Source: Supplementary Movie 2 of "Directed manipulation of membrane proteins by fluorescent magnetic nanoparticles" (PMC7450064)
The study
The authors attach roughly 100 nm fluorescent magnetic nanoparticles to membrane lipids or proteins, track them one at a time, and apply a magnetic field with a needle on a micromanipulator.

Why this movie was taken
To follow one particle on a living CV-1 cell (African green monkey kidney fibroblast) while the magnet is applied. The particle is bound through a biotinylated anti-GFP nanobody to GPI-GFP, a lipid-anchored protein of the outer plasma membrane leaflet. The magnetic tip is to the right of the field. Single panel: raw fluorescence time-lapse in grey (particle bright; GFP and cell outline not shown). The coloured line is the particle's whole tracked path, coloured by time (apparently blue early, red late) and already drawn in the first frame; the magenta circle apparently marks the tracked particle. Clock in mm:ss, 00:00 to 01:59; playback 10 times real time; scale bar 1 µm. The cell was later fixed and stained for F-actin, not shown here.

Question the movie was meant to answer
How does a particle bound to a membrane protein on a live cell move over time in the needle's magnetic field?

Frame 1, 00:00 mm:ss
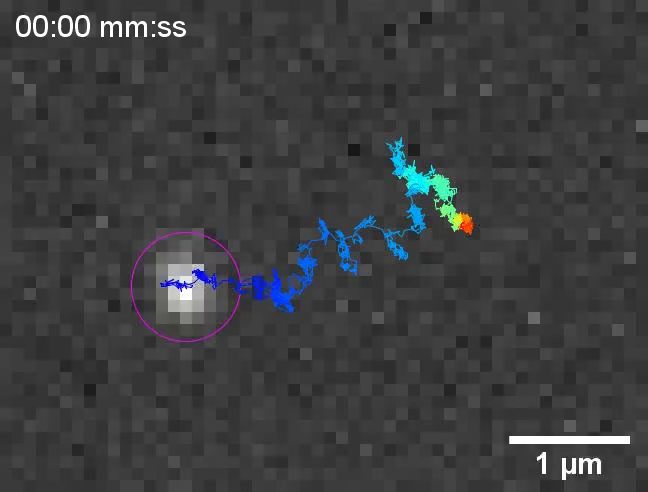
GPI-GFP sits in the outer leaflet of the CV-1 cell's plasma membrane, held only by its lipid anchor, with no segment reaching the cytoplasm. A nanobody tethers the roughly 100 nm magnetic particle to it, possibly to several copies at once, so the particle reports how the anchored protein moves. Such a protein should diffuse in two dimensions, slowed by membrane viscosity. In other cells, transmembrane proteins held by the cortical actin mesh act as pickets that confine even outer-leaflet lipids and GPI proteins (PMC4265843), and crosslinking of GPI proteins can cause transient, actin-dependent arrest (PMC5691105). The needle adds a steady pull, testing whether the membrane lets its cargo drift freely toward the magnet or holds it at barriers.

At time zero the particle is a single small spot about 0.2 µm from the end of its path farthest from the magnet, so none of the advance has happened yet. The overlaid track already gives the outcome: a net shift of about 2.3 µm toward the magnet, but with dense knots joined by thin stretches, sideways detours and a compact final cluster. That pattern suggests biased diffusion interrupted by local confinement, probably by cortex-linked obstacles, though neither actin nor the cell outline is visible here, and knots can also arise from random motion.

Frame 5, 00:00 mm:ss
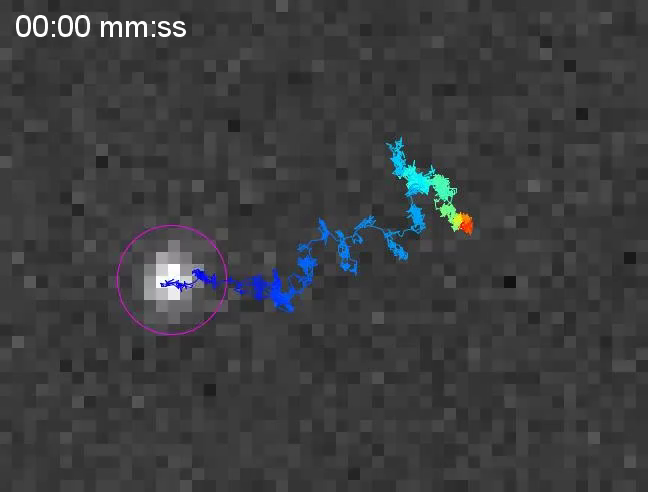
The anchored GPI-GFP and its particle are moving thermally, with no visible response to the magnet yet. In well under a second, the particle jumps almost 0.2 µm away from the needle, returns most of the way, then edges back again, ending roughly 0.1 µm farther from the magnet than it began. Lipid and solvent collisions probably drive these reversals, and the particle rocking on its flexible nanobody link may add a little.

The small retreat does not mean the pull is absent. The full track averages only about 20 nm/s toward the magnet, so even a somewhat faster early drift would be hidden beneath random steps of this size over so short a time. The steps also argue against a rigidly held anchor: the particle explores its immediate surroundings freely. Whether barriers bound that area cannot be judged from so few positions, and the direction of the force should emerge only as many steps accumulate.

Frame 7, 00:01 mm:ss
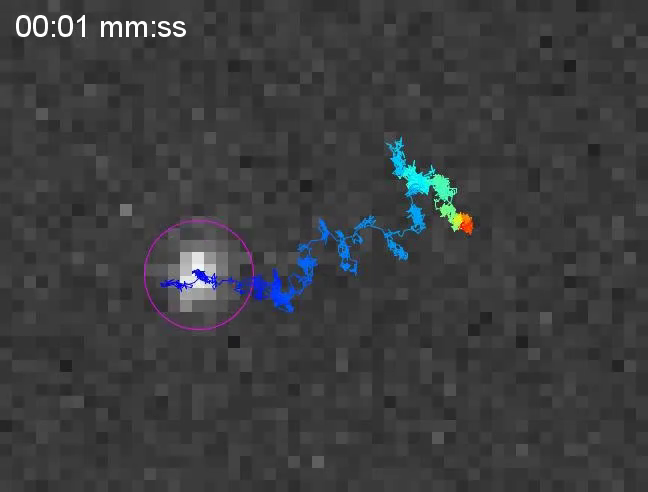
The anchored GPI-GFP now carries its particle past its starting point toward the magnet for the first time, in one quick hop. The particle covers nearly 0.25 µm within about 0.2 s, crossing a thin link in its track. It is almost still in the next 0.2 s, in the next small knot, having more than recovered the earlier retreat and ending roughly 0.1 µm nearer the needle than at time zero.

The hop is far faster than the track's average drift, but only about a third larger than the earlier jump away from the magnet, so thermal diffusion alone could produce it. The steady pull probably only makes forward steps slightly more likely. Moving and then lingering fits an anchor slipping between neighbouring membrane compartments, which in other cells span tens to a few hundred nanometres. One hop and so brief a stop cannot distinguish a barrier from chance, or from transient trapping of crosslinked GPI-GFP.

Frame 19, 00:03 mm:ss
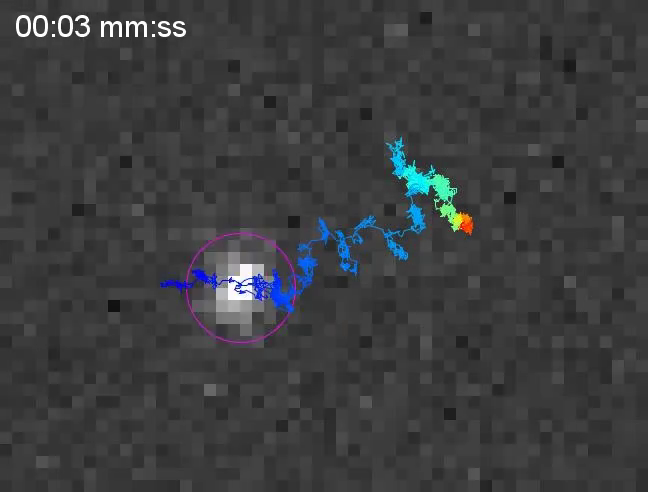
The anchored GPI-GFP lingers in one small membrane patch, then breaks out toward the magnet. For nearly 2 s its particle rocks by up to about 0.1 µm within the small knot and edges to its magnet-facing side. Then, within roughly 0.4 s, it crosses the next thin link and covers about 0.25 µm, entering a looser, looping stretch of track. It is now about 0.45 µm nearer the needle than at time zero.

This longer dwell hints at temporary confinement: its steps of roughly 0.08 µm largely cancel, leaving a net shift of less than 0.1 µm where independent steps would typically have spread it over 0.2 µm. The anchor may have been held between cortex-linked pickets, or stalled by crosslinking, until a thermal step freed it. Rocking of the particle on its link would also give steps that cancel, and a random walk often lingers this long. The pull may favour escape on the magnet side. Both larger forward hops point that way, but two hops remain compatible with chance, and the actin that could form a barrier is not visible.

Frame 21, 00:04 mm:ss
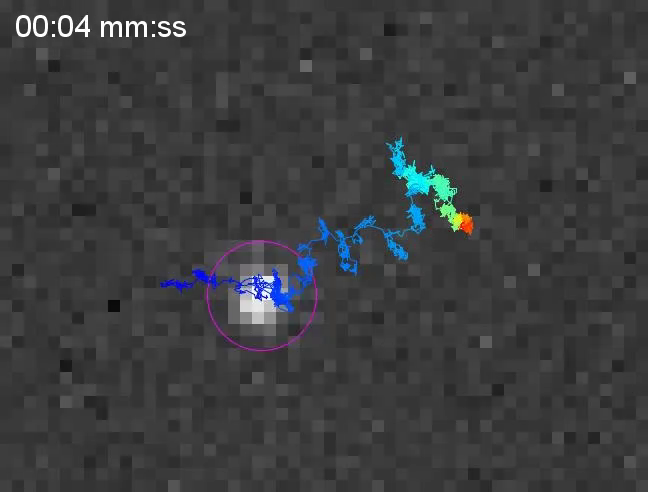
The anchored GPI-GFP keeps moving freely after its escape, suggesting that it has entered a more open stretch of membrane. Its particle first shifts sideways by only a few tens of nanometres, too little to interpret. In the next fraction of a second it moves almost 0.2 µm toward the magnet and slightly to one side. It is now about 0.65 µm nearer the needle than at time zero, near the edge of the loosely looped part of its track and just short of a much denser knot.

Loops spread over roughly a quarter of a micrometre indicate that the anchor doubles back here rather than being pulled straight through. Fewer or leakier cortex-linked pickets could explain this, as could release from transient crosslinking. The pull probably biases these steps, and this third sizeable forward move adds modest support, but a single step of this size still needs no more than thermal diffusion.

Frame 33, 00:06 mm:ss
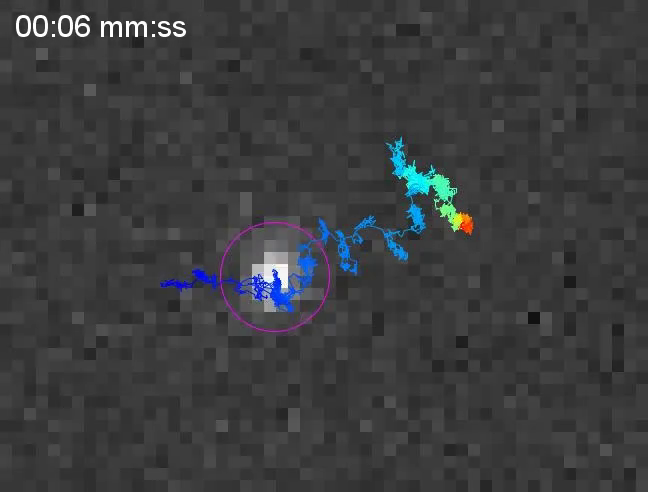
The anchored GPI-GFP first wanders in the open stretch, then enters the edge of the dense knot and moves across the direction of pull. For about 1.4 s its particle shuttles back and forth, at one point giving up roughly 0.1 µm against the pull and then recovering it, with no net progress. It then moves about 0.15 µm toward the magnet in roughly 0.4 s. After that its forward progress nearly stops, while it shifts about 0.1 µm sideways along the knot, ending roughly 0.75 µm nearer the needle than at time zero.

The knot is elongated crosswise to the pull, as expected if the field presses the anchor against a row of cortex-linked pickets, leaving it free mainly to slide along them. This is a guess: one sideways step fits ordinary diffusion too. The continuing movement does argue against complete arrest by crosslinking so far. A long stay here would strengthen the barrier reading.

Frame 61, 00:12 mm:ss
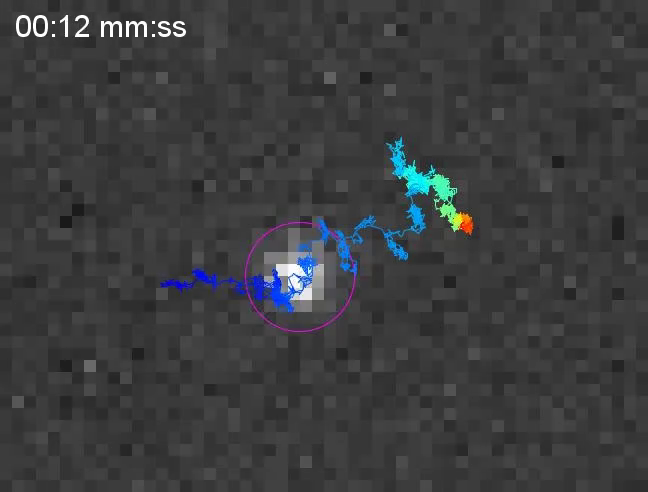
The anchored GPI-GFP stays in the dense knot for about five seconds, its longest hold so far, then crosses out toward the magnet. Its particle first slides about 0.3 µm across the pull to the knot's other end in under half a second. It then rocks within roughly 0.1 µm along the pull, even drifting slightly away from the needle, but near 10 s it twice slides about 0.15 µm back along the knot and returns. In the last 0.4 s it crosses a thin link toward the next knot, covering over 0.2 µm. It ends level with where it was at 6 s but about 0.2 µm nearer the magnet.

The anchor's excursions stop growing after about 0.4 s, which supports real confinement in a patch that is longer across the pull than along it. The anchor was probably searching along a row of cortex-linked pickets until it found a gap, or one opened as actin remodelled. The repeated crosswise slides argue against a fixed tether, but brief crosslinking stalls remain possible, and a weakly pulled random walk could occasionally linger this long.

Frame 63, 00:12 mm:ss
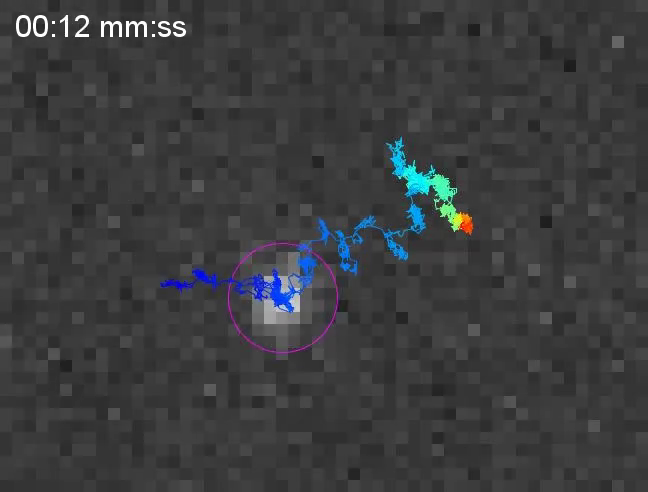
The anchored GPI-GFP falls back, against the pull, into the membrane patch it had just left, so the exit at 12 s was only an excursion. In under half a second its particle first shifts less than 0.1 µm, mostly sideways, then moves about 0.2 µm back across the thin link into the dense knot. It gives up roughly 0.15 µm of its progress toward the magnet.

Several strands in that link fit repeated crossings. If cortex-linked pickets bound the patch, their gap is passable both ways and stayed open for at least this brief interval. The return also shows that thermal motion can still outdo the needle over such distances, so the force probably biases the walk only weakly, perhaps by tens of femtonewtons or less. Recoil of an elastic tether or barrier would also bring the particle back, and one reversal cannot tell these apart.

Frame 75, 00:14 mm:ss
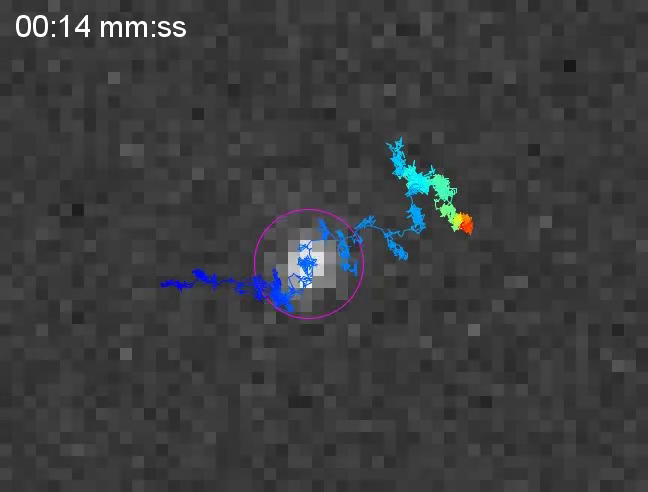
The anchored GPI-GFP leaves its patch again and this time travels farther, into the next small stretch of membrane. For roughly 1.5 s its particle stays in the dense knot, sliding about 0.1 µm to one end, pausing, then running nearly 0.2 µm back along the knot. It then crosses the link to the magnet side by about 0.2 µm, and moves a similar distance across the pull into the middle of the next knot. It ends about 1.0 µm nearer the needle than at time zero.

This second exit on the same side fits a leaky gap between cortex-linked pickets that lasts at least a couple of seconds, and a permanent short tether now looks less likely. The final step runs mostly across the pull, so thermal motion or local membrane structure, more than the needle, probably set the route. The pull may still favour the forward exit, but two exits and one return remain too few to show it.

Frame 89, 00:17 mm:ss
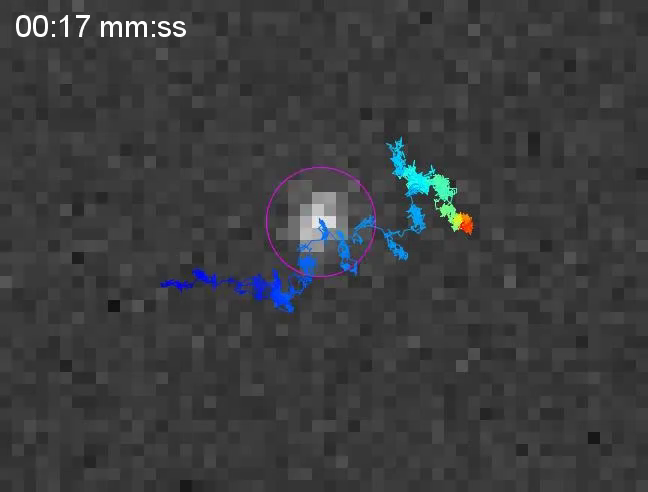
The anchored GPI-GFP pauses in the middle knot, then leaves it mainly across the pull instead of toward the needle. For about 1.5 s its particle wanders within roughly 0.1 µm, first slightly away from the magnet and back, then to one side. It then reverses and crosses the patch sideways by more than 0.2 µm in under half a second, steps nearly 0.2 µm forward, and slides on along a narrow side branch of the track. Net displacement is about 0.35 µm sideways but only 0.1 µm toward the magnet.

Such a route is what a weakly biased anchor would show if cortex-linked pickets blocked the direct path, leaving it to find openings at the side. Unbiased sideways diffusion would look similar, because a weak pull does nothing to suppress it. Renewed movement after each short stall again argues against lasting arrest by crosslinked GPI-GFP, although brief trapping could explain the pause.

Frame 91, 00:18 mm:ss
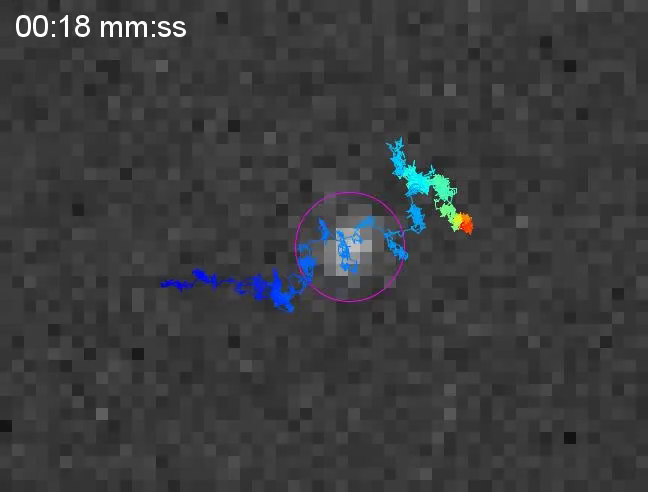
The anchored GPI-GFP backs out of the narrow side branch and crosses toward the magnet into a fresh stretch of membrane. Its particle is almost still at the branch tip for about 0.2 s, then in a similarly short time moves over 0.3 µm, partly toward the needle and partly back across the pull. It lands in the middle of the next knot, having covered roughly 60% of the track's total advance toward the magnet.

The side branch looks like a dead end, not the sideways opening I suggested, because the onward link leaves from its base. That link appears as a single thin strand, so this passage was probably made once and quickly, as expected for a hop through a gap between cortex-linked pickets that the pull may discourage from reversing. The hop is about three times the particle's typical step so far, which fits brief release from restraint better than one uniform mobility, although an unhindered GPI-anchored protein could easily diffuse this far. The new knot again lies crosswise to the pull, which weakly favours repeated barriers.

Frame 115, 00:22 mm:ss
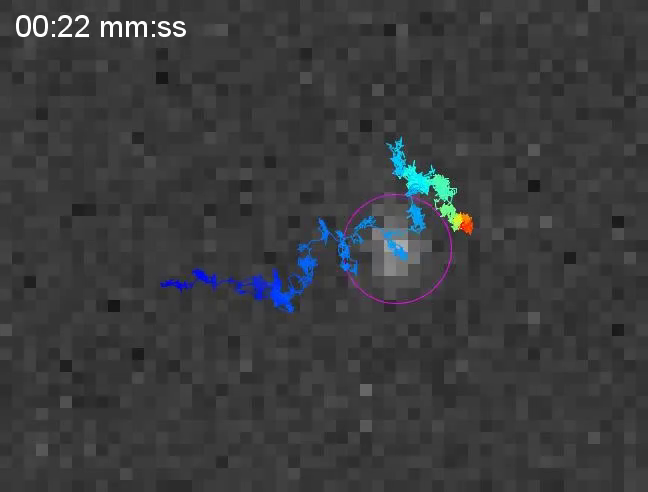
The anchored GPI-GFP searches its patch for about three seconds, then moves on toward the magnet. Its particle slides about 0.2 µm across the pull to one end of the knot and lingers there for roughly a second. It then runs back nearly 0.3 µm to the end where it had entered, without recrossing that link. From there it edges forward, enters a diagonal arm and, in under a second, moves over 0.3 µm into the next knot. Net gain is about 0.4 µm toward the magnet, with almost no sideways shift.

Dwell, crosswise search and quick exit again fit gaps between cortex-linked pickets, with the pull probably discouraging reversal, though chance could produce one such sequence. The particle has covered roughly three quarters of its total advance in under a fifth of the movie. The 20 nm/s average I used earlier therefore understates early drift, now about 80 nm/s, which is harder to attribute to unbiased diffusion alone.

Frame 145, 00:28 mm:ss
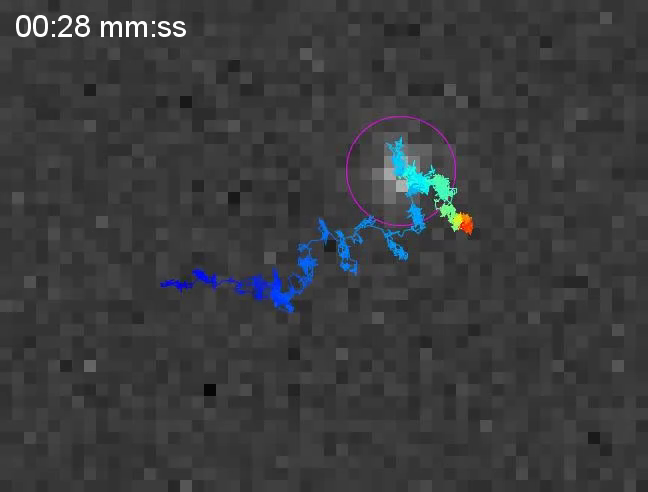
The anchored GPI-GFP keeps moving but stops advancing, turning almost entirely across the pull. After about a second in its old patch, the particle crosses a thin link in under a second, moving about 0.3 µm forward and sideways. It lingers within roughly 0.1 µm for two seconds, then moves nearly 0.3 µm sideways into the next dense region. Finally, in about 0.2 s, it jumps 0.2 µm into a side arm, mostly away from the needle, which cancels its forward gain. Net shift is about 0.65 µm sideways and almost nothing toward the magnet.

Mobility this high with no net progress argues against a crosslinked, arrested anchor. It fits the pull pressing the anchor against a larger obstacle, perhaps a denser cortex-linked fence, with thermal motion carrying it along the barrier and briefly back from it. A local change in membrane slope, or unbiased sideways diffusion, could look the same. The drawn track doubles back from this arm, so it is probably another dead end, like the earlier side branch.

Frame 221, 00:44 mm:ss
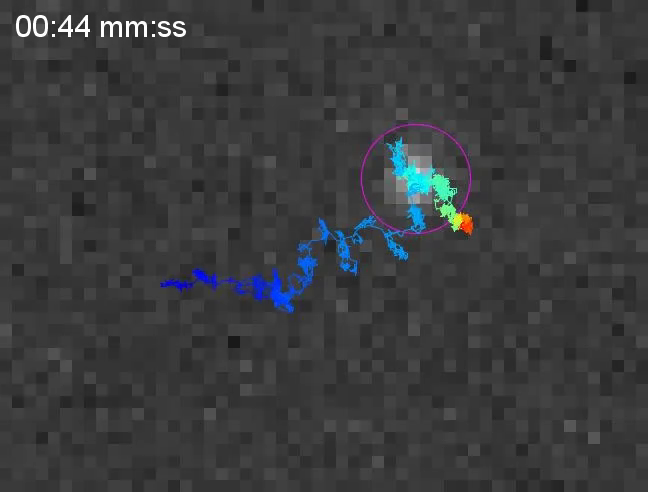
The anchored GPI-GFP first explores the side arm, then hops out of it and is held in one membrane patch. For nearly 4 s its particle runs up the arm, away from the base by about 0.2 µm, comes back and runs up again, supporting a dead end there. At about 33 s it leaves in one quick hop of over 0.25 µm, about 0.2 µm of it toward the magnet. It then stays around one spot for the remaining 11 s, rocking by about 0.1 µm, with no net drift. Net gain over the interval is only about 0.1 µm, so the average has fallen from about 80 nm/s early on to less than 10 nm/s.

The needle's pull should hardly change over so short a distance if the tip is still, so resistance in the membrane has probably risen. The anchor's short steps remain nearly as large as before, yet its excursions stop growing within half a second. That fits a tighter fence of cortex-linked pickets, with the anchor jostling inside, better than heavier drag from a growing cluster of crosslinked GPI-GFP. A short, loose tether to the cortex would look similar.

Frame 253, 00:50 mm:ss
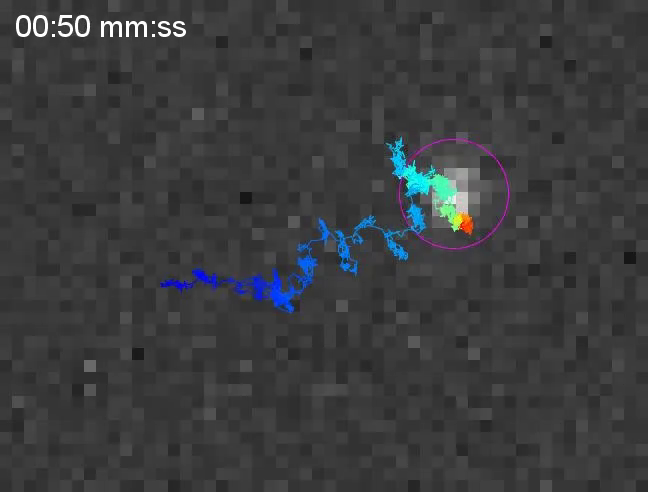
The anchored GPI-GFP finally leaves the patch that held it for over 14 s and resumes its advance toward the magnet. For about three more seconds its particle jostles there, sitting slightly farther from the needle. Just after 47 s it crosses the patch and enters the next knot in a single hop of about 0.3 µm toward the magnet, within roughly 0.2 s. It then stays there, rocking by less than 0.1 µm, for a net gain of about 0.2 to 0.3 µm forward and 0.1 µm sideways.

The hold was longer than a weakly pulled random walk of the earlier mobility would normally give, so confinement or tethering here is more likely than chance. A hop this quick shows that mobility was not lost, as it would be with a large, slow GPI-GFP cluster. It fits a gap found or opened in a cortex-linked fence, or release from transient arrest. The anchor now has about 95% of its total advance, so most of the remaining 70 s must pass with little forward progress.

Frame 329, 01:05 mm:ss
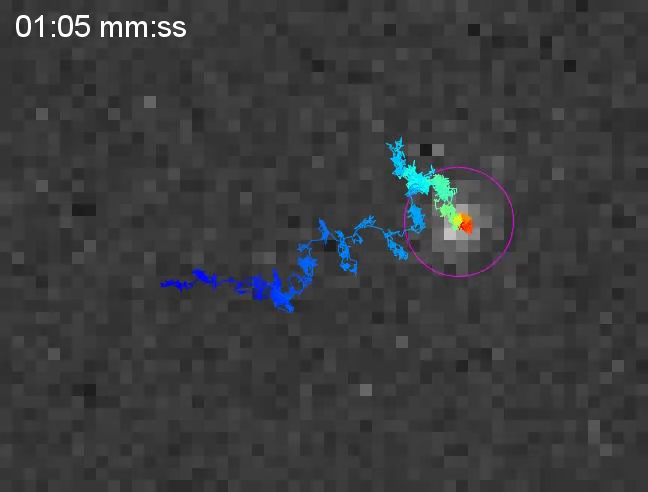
The anchored GPI-GFP has again almost stopped advancing, and most of its movement is now across the pull. For about five seconds its particle rocks in the knot it had just entered, on average perhaps 0.05 µm farther back. At about 56 s it slides through a short link, and at about 60 s it moves on again, together covering roughly 0.3 µm across the pull and 0.1 µm toward the magnet. From about 61 s it stays within roughly 0.05 µm at the margin of its final cluster, its quietest stretch so far.

This slide undoes part of the large sideways shift seen by 28 s. Movement both ways across the pull, with little progress along it, fits an anchor searching along a cortex-linked barrier on its magnet side, although ordinary diffusion could do the same. The two slides show the anchor was not yet fixed. The sudden quiet that follows may mark tighter confinement or growing GPI-GFP crosslinking, but is still too brief to tell.

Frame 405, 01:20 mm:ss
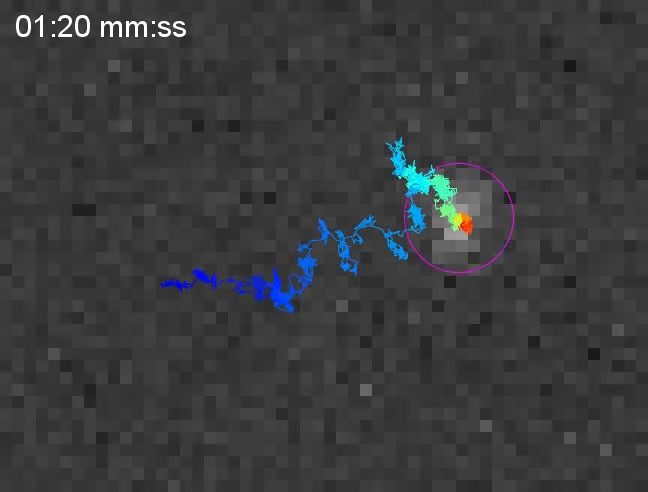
The anchored GPI-GFP makes no further progress and has now settled into the tightest hold of the movie. For all 15 s its particle stays within roughly 50 nm, with no net gain toward the magnet. Its largest shift, a few tens of nanometres across the pull near 78 s, reverses by 80 s and is probably thermal jitter or localisation error.

The quiet noted at 65 s is therefore sustained. Earlier holds left room for jostling over 0.1 µm or more and crosswise sliding; this one shows almost none. Either the cortex-linked compartment is smaller here, perhaps a corner where the pull pins the anchor, or the anchor itself has become less mobile. Crosslinking of more GPI-GFP copies could do that, as could capture in a caveola or endocytic pit, known in other cells for clustered GPI proteins, or nonspecific sticking. Renewed sliding would favour the compartment; lasting arrest would favour binding, though neither actin nor pits are visible.

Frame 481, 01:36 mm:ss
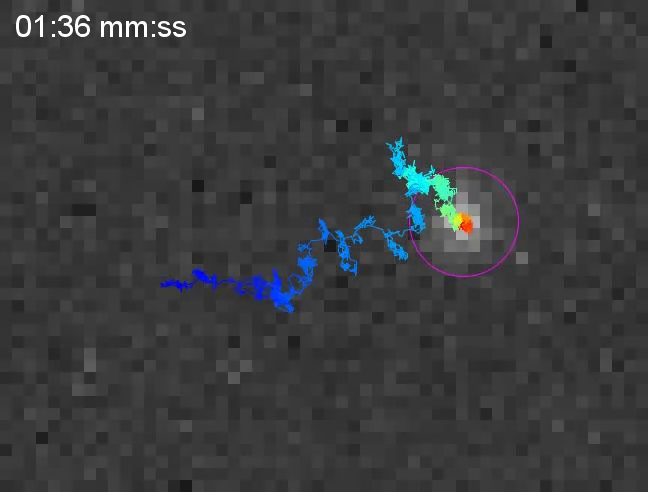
The anchored GPI-GFP stays arrested. For another 16 s its particle remains within roughly 50 nm, making this hold at least 30 s long. Free diffusion at even a small fraction of its earlier mobility would have carried it out of so small an area.

By the criterion I set at 80 s, the missing crosswise slides tilt the reading from a roomy picket compartment toward binding: a crosslinked GPI-GFP cluster linked indirectly to the cortex, capture in a caveola or pit, or sticking to the cell surface. A very tight corral would look the same.

From about 91 s the particle may edge a few tens of nanometres toward the magnet. That is close to jitter, but the latest part of the drawn cluster also lies on the magnet side. If real, a creep of about 2 nm/s could be a soft attachment yielding or moving with the cortex under a still-active pull; slow cell or stage drift could also produce it.

